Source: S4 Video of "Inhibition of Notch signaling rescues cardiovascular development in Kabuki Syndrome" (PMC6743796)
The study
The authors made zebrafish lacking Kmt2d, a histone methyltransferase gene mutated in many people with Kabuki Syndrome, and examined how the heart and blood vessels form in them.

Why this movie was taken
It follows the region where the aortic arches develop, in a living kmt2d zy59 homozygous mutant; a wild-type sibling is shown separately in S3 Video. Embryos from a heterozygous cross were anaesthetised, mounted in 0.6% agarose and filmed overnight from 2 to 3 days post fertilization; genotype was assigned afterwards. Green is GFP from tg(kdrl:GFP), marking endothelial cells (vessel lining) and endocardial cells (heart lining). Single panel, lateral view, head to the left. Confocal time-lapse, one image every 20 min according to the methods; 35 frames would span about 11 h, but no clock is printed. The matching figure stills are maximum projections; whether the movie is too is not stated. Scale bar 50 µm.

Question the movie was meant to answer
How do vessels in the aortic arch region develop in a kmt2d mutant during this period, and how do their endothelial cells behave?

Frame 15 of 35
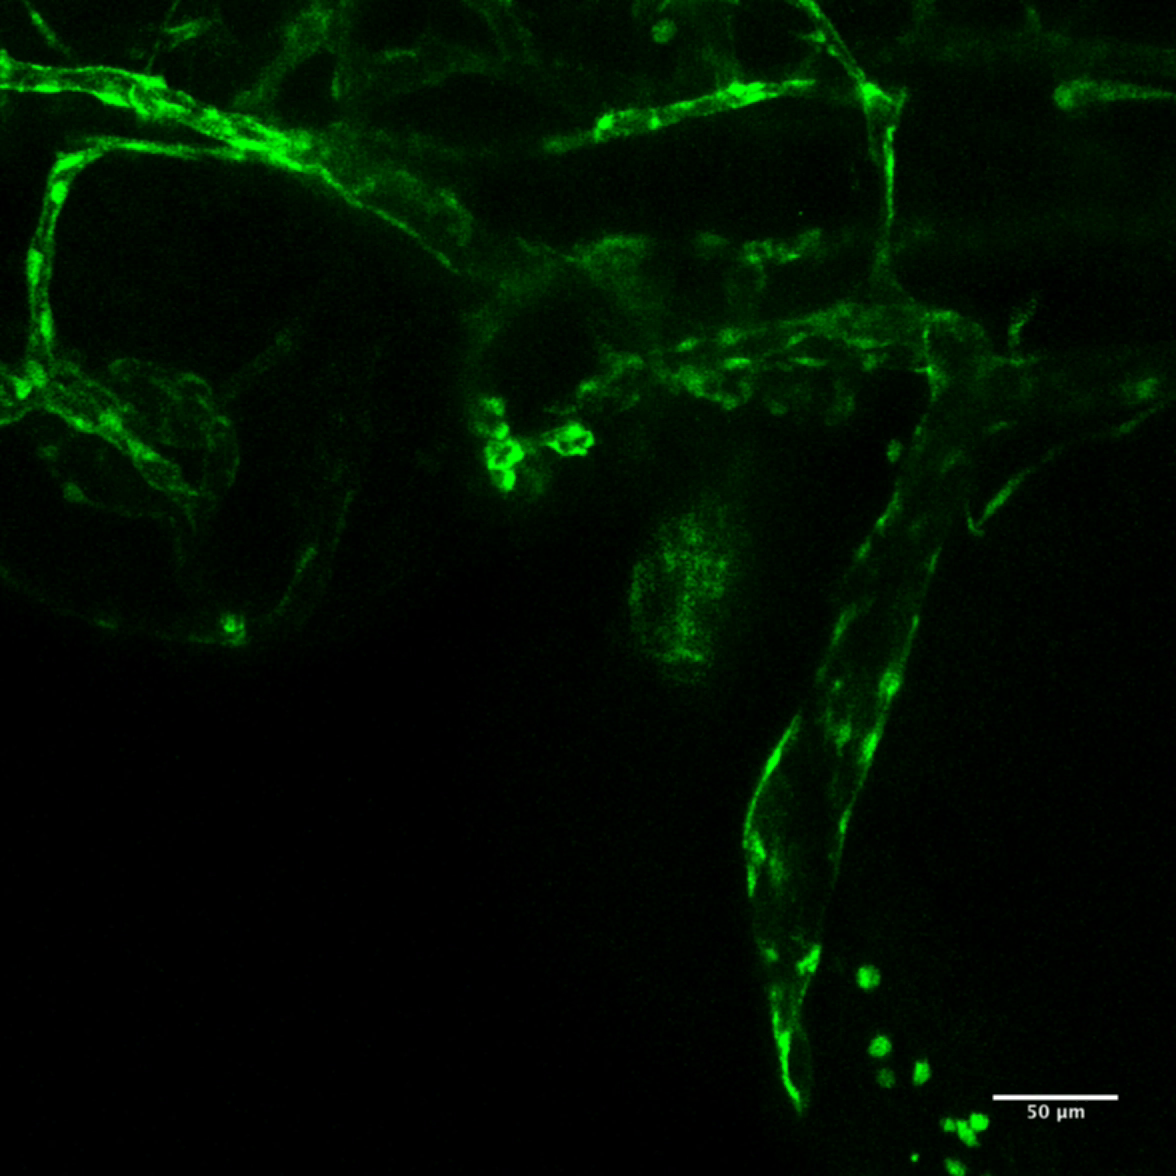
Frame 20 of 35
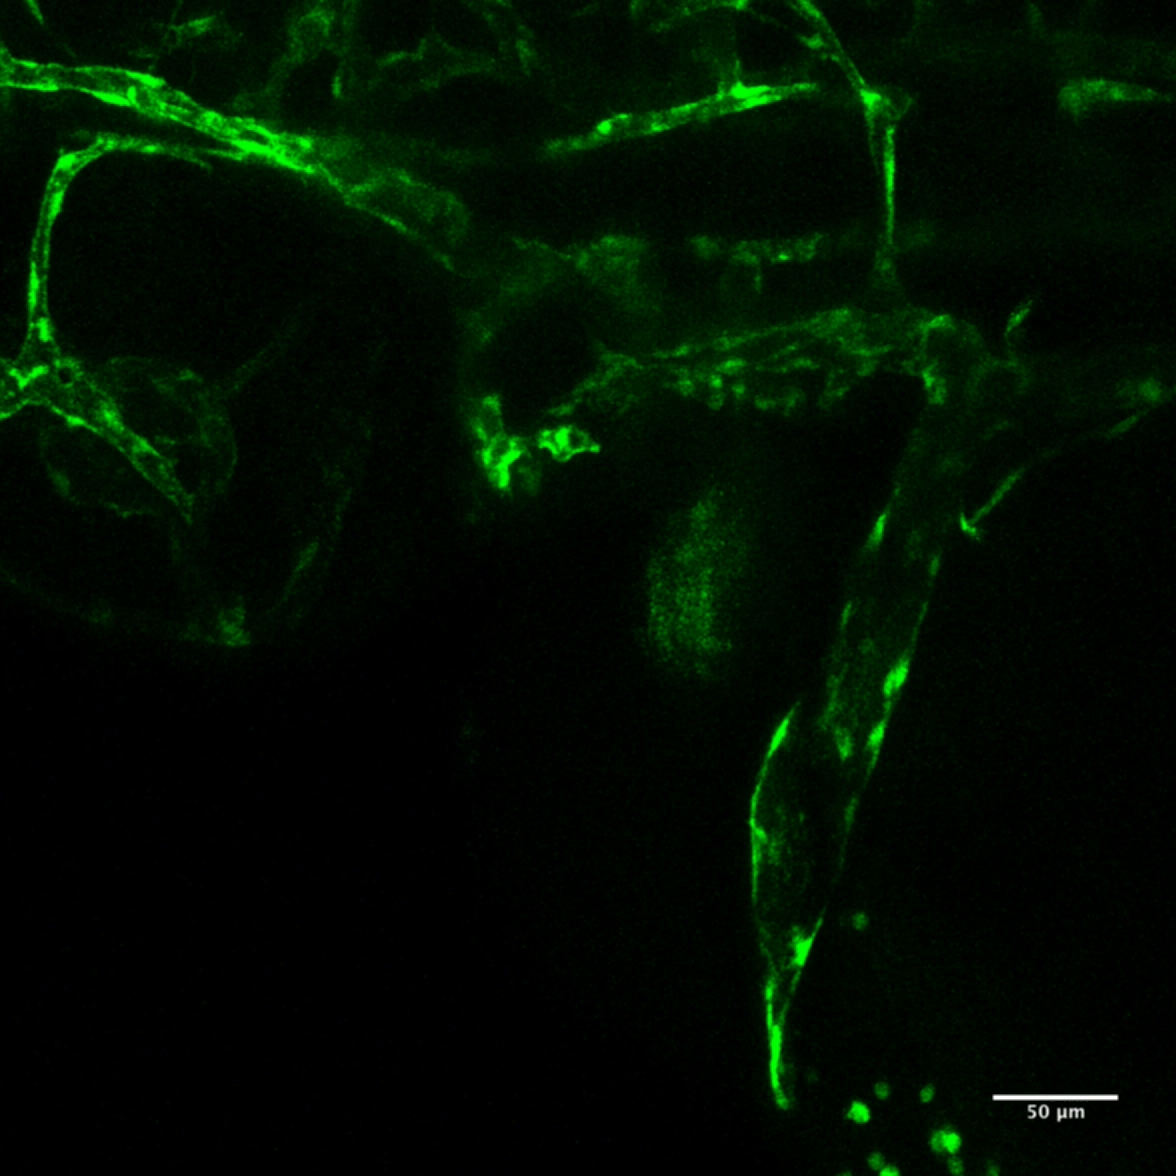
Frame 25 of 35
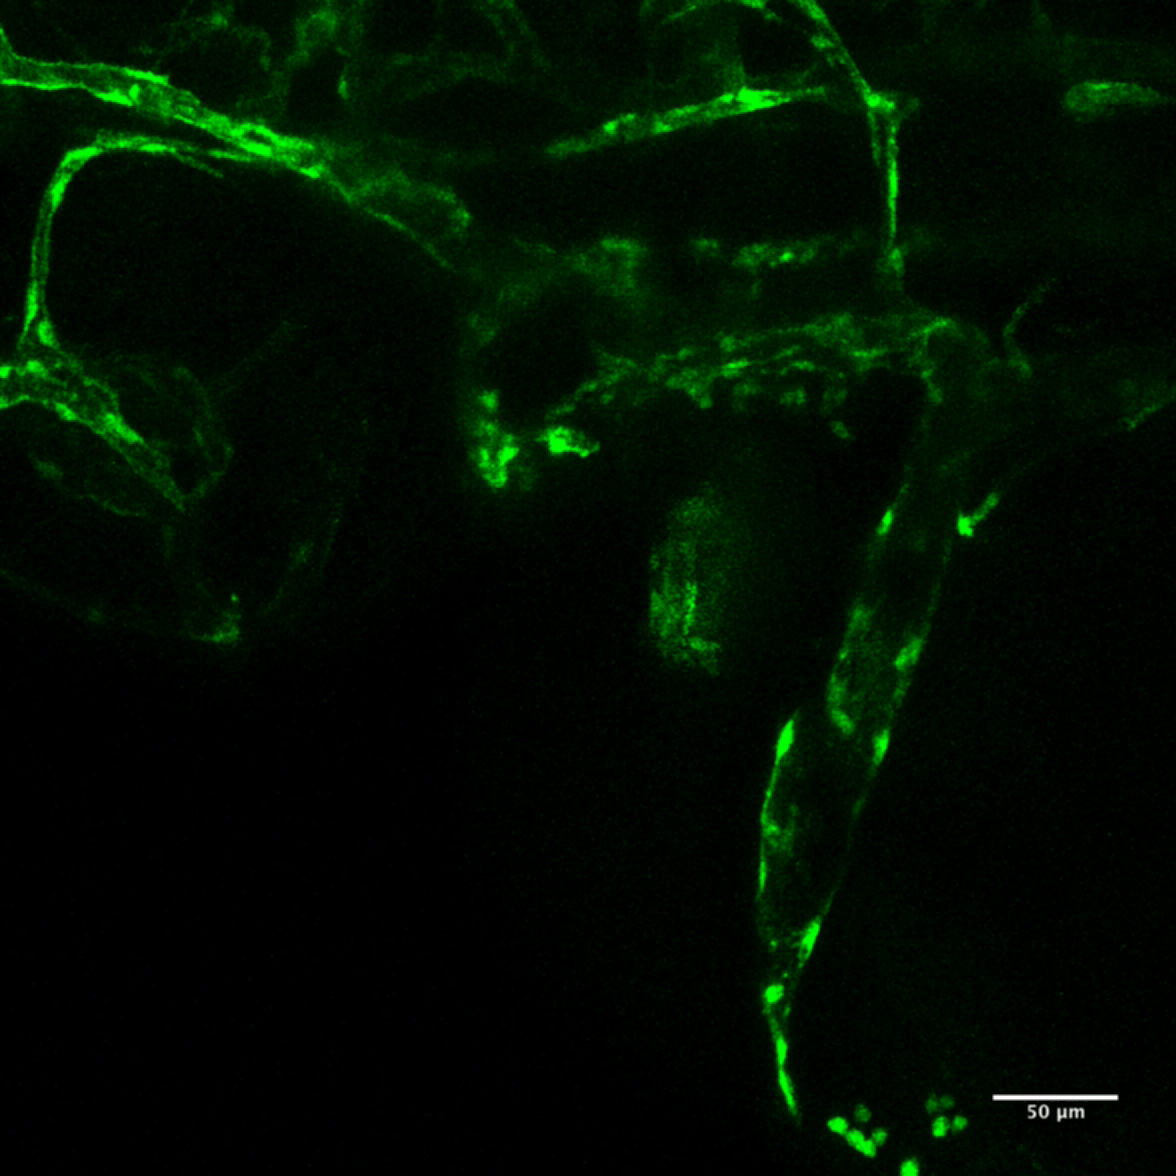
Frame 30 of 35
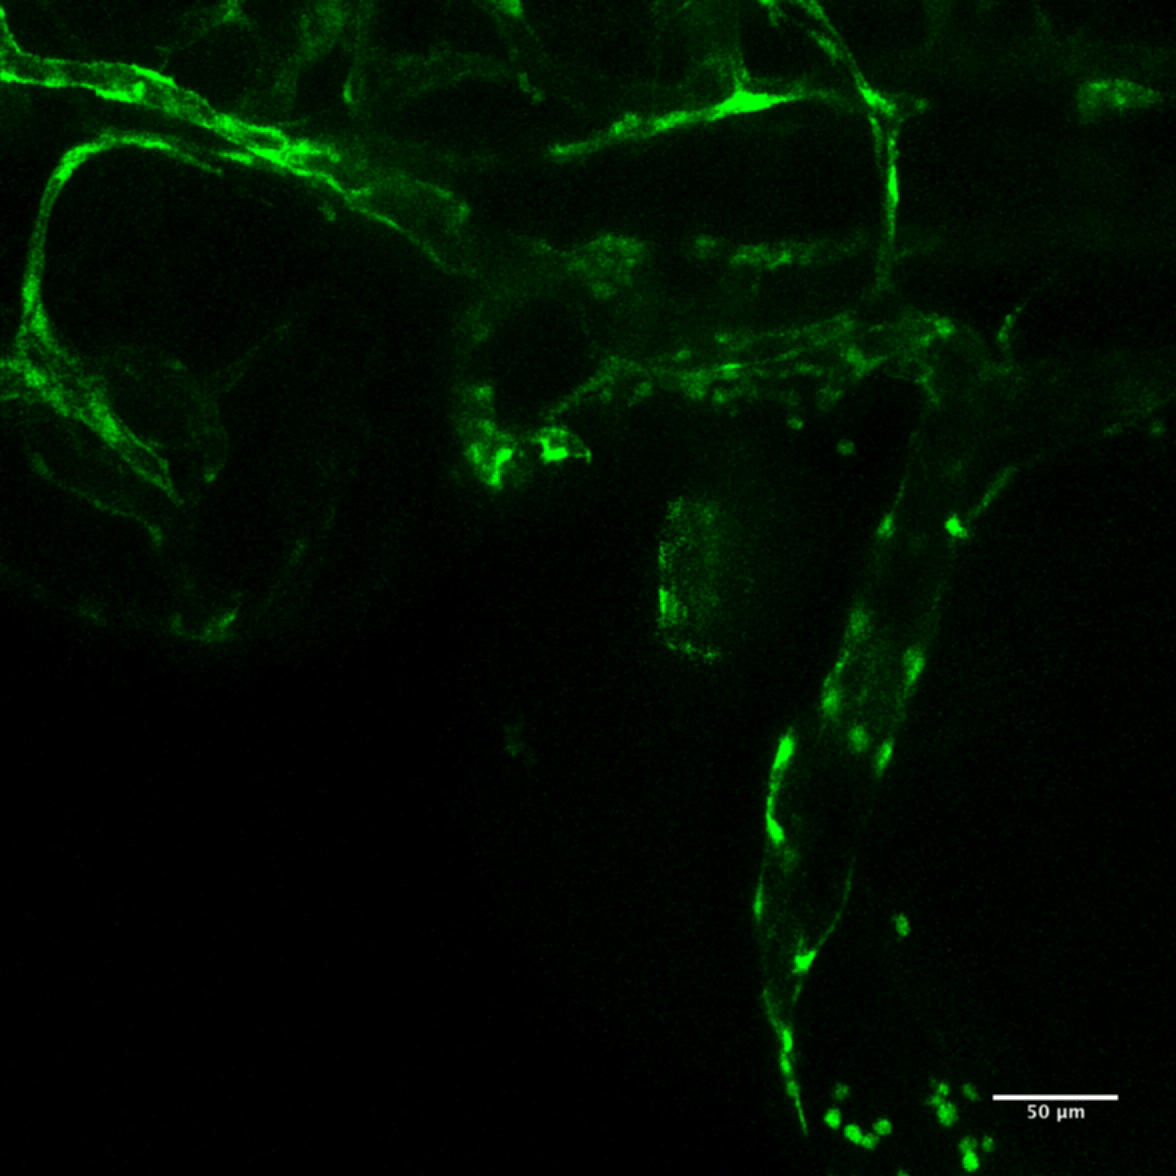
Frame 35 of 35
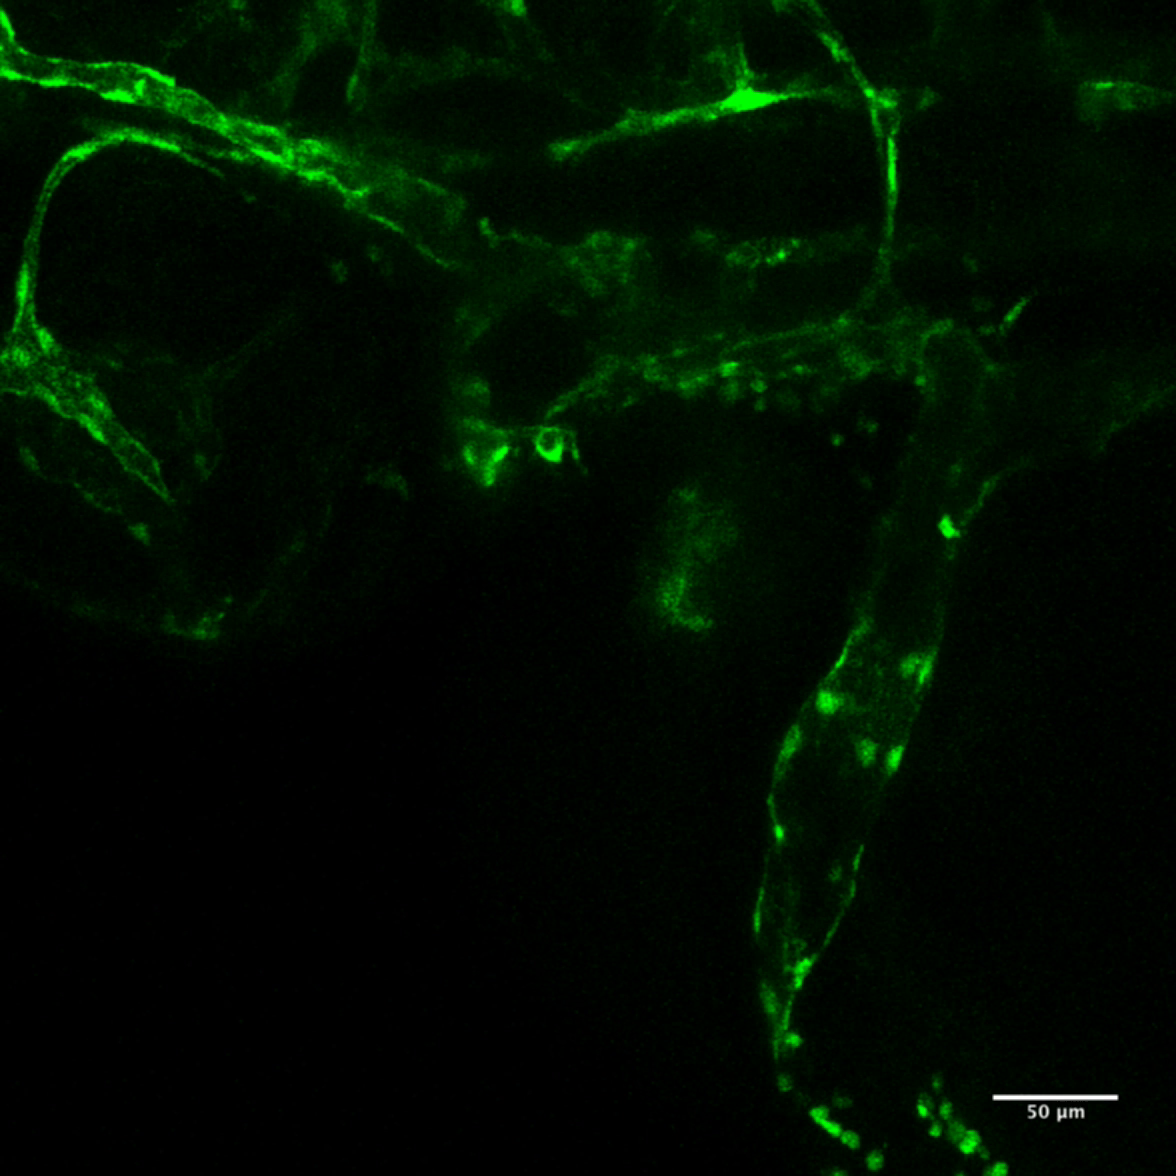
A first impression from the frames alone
The upper vein lining forms a sleeve-like edge inside the wider lower segment, then realigns. The upper front wall steps inward while a mesh-textured patch with a distinct, often curved lower edge lies between the walls, so the narrow upper segment appears nested in the wider one. The step lasts several hours and smooths by about frames 33-35. Candidates are a moving endothelial sheet edge, two lining layers sliding past each other, a transient fold or valve-like flap, or an intussusceptive septum. The notes describe the step, but not the step and internal edge as one structure.

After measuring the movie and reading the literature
Vein "sleeve" is probably dim wall, not nesting
In one mutant fish embryo a large vein looked as if a narrow tube sat inside a wider one for about five hours, but faint signal fills the gap between the two bright walls in all 17 frames measured, so unevenly bright wall seen in a flattened image is the likelier reason.

The decisive test, a cross-section of the vein, cannot be run on this flattened movie, so what follows is a best reading of one embryo.

The vein, probably the common cardinal vein, seemed to have a narrow upper part tucked inside a wider lower part. That appearance is real. The bright front wall jumps inward by 9-15 µm in 9 of 9 sampled frames from 15 to 31 and is smooth again by 33. A mesh-textured patch between the walls ends in a lower edge lined with bright cell bodies, and the region below it darkens.

An empty gap between nested tubes is not supported. With dim signal displayed, a faint slanting outline links the two bright stretches. The gap centre averages 14.6 grey levels against 5.4 expected from blur and is higher in 17 of 17 frames. Set against the brighter local background it remains higher in 17 of 17, though by only about one grey level in frame 19. Lowering the threshold from 30 to 12 reduces the jump from 25-41 to 8-23 px. The outlines align as bright cells occupy the dim stretch and the lower wall moves inward.

Several measurements speak against a simple answer. The jump shrinks but does not vanish, and is erratic at threshold 10. A dim outer layer would also fill the gap. A bright band descended about 33 µm between about frames 5 and 19, as a moving group of cells might; later the edge went back up 14 µm and then down 9 µm. I therefore give uneven brightness and limited depth about 70%, and a moving edge or second layer about 18%.

Why the stretch is dim is untested. A thin or weakly labelled cell would do it, as would wall leaving the imaged depth: the authors used a 10x dry objective, 2.88 µm interval and the smallest stack covering the arches, and show maximum projections. The step is absent in both other movies that show this vein well, wild-type S3 and mutant S8; S6 and S7 could not test it. S3 does show a sharp dark window in the vein.

The source text and figures examined (Figs 5 and 9, S4 Fig, S3 Table) do not discuss the step. The nearest paper opened, PMC13404086, describes sheet migration and a dorsal double layer in this vein at an earlier stage. Nothing new is established. The dark, cell-rimmed window is a lead needing full-depth imaging with a junction marker.

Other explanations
1. Moving edge of a cell group, sheet or second layer (about 18%). For: edge lined with cells; bright band descends about 33 µm over roughly frames 5-19; a double endothelial layer is mentioned dorsally in this vein at 31-40 hpf. Against: from frame 19 the edge goes back up 14 µm and then down 9 µm; the window below keeps signal above outside. Not excluded.
2. Two layers sliding, a fold or a flap (about 8%). For: nested look at normal contrast; a dim outer layer could explain the bridge. Against: no two overlapping outlines seen in any frame viewed; absent in S3 and S8 (2 of 2 informative movies).
3. Intussusceptive septum or pillar (about 2%). For: bright bodies between the walls. Against: no divided lumen seen; the feature is at the front outline.
4. Drift, focus jump or splice alone (about 2%). Against: a check.

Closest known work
Nearest opened: PMC13404086 (passages): same vein, kdrl:EGFP zebrafish, 31-40 hpf; collective sheet migration, initially open-ended tube, connected to the heart by 50 hpf, dorsal double layer. Differs: earlier stage, no nested step in the passages read. It cites Helker 2013 and Hamm 2016, which my searches did not return and I did not read. PMC11632009 (opened in passages): posterior cardinal vein cell size and diameter, a different vein. PMC6743796 (source, opened): same movie, vein not discussed. Not opened: PMC6026200 and PMC10706262 (pillars in the caudal vein plexus); PMC11392406 (dorsal aorta shape change). Left as new: nothing established; the dark, cell-rimmed window is an untested lead.

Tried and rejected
Empty gap between two separate tubes: not supported, because gap signal exceeds blur in 17 of 17 frames; overlapping layers with a dim outer one are not excluded. First version of that control failed, then repaired. Drift, bleaching, saturation or repeats as sole cause: rejected. A steadily advancing edge: rejected only for frames 19-35; earlier descent is seen in the kymograph. A width measurement at two levels was dropped because heart glow and a dim wall spoiled it. Threshold 10 was too near background to read.

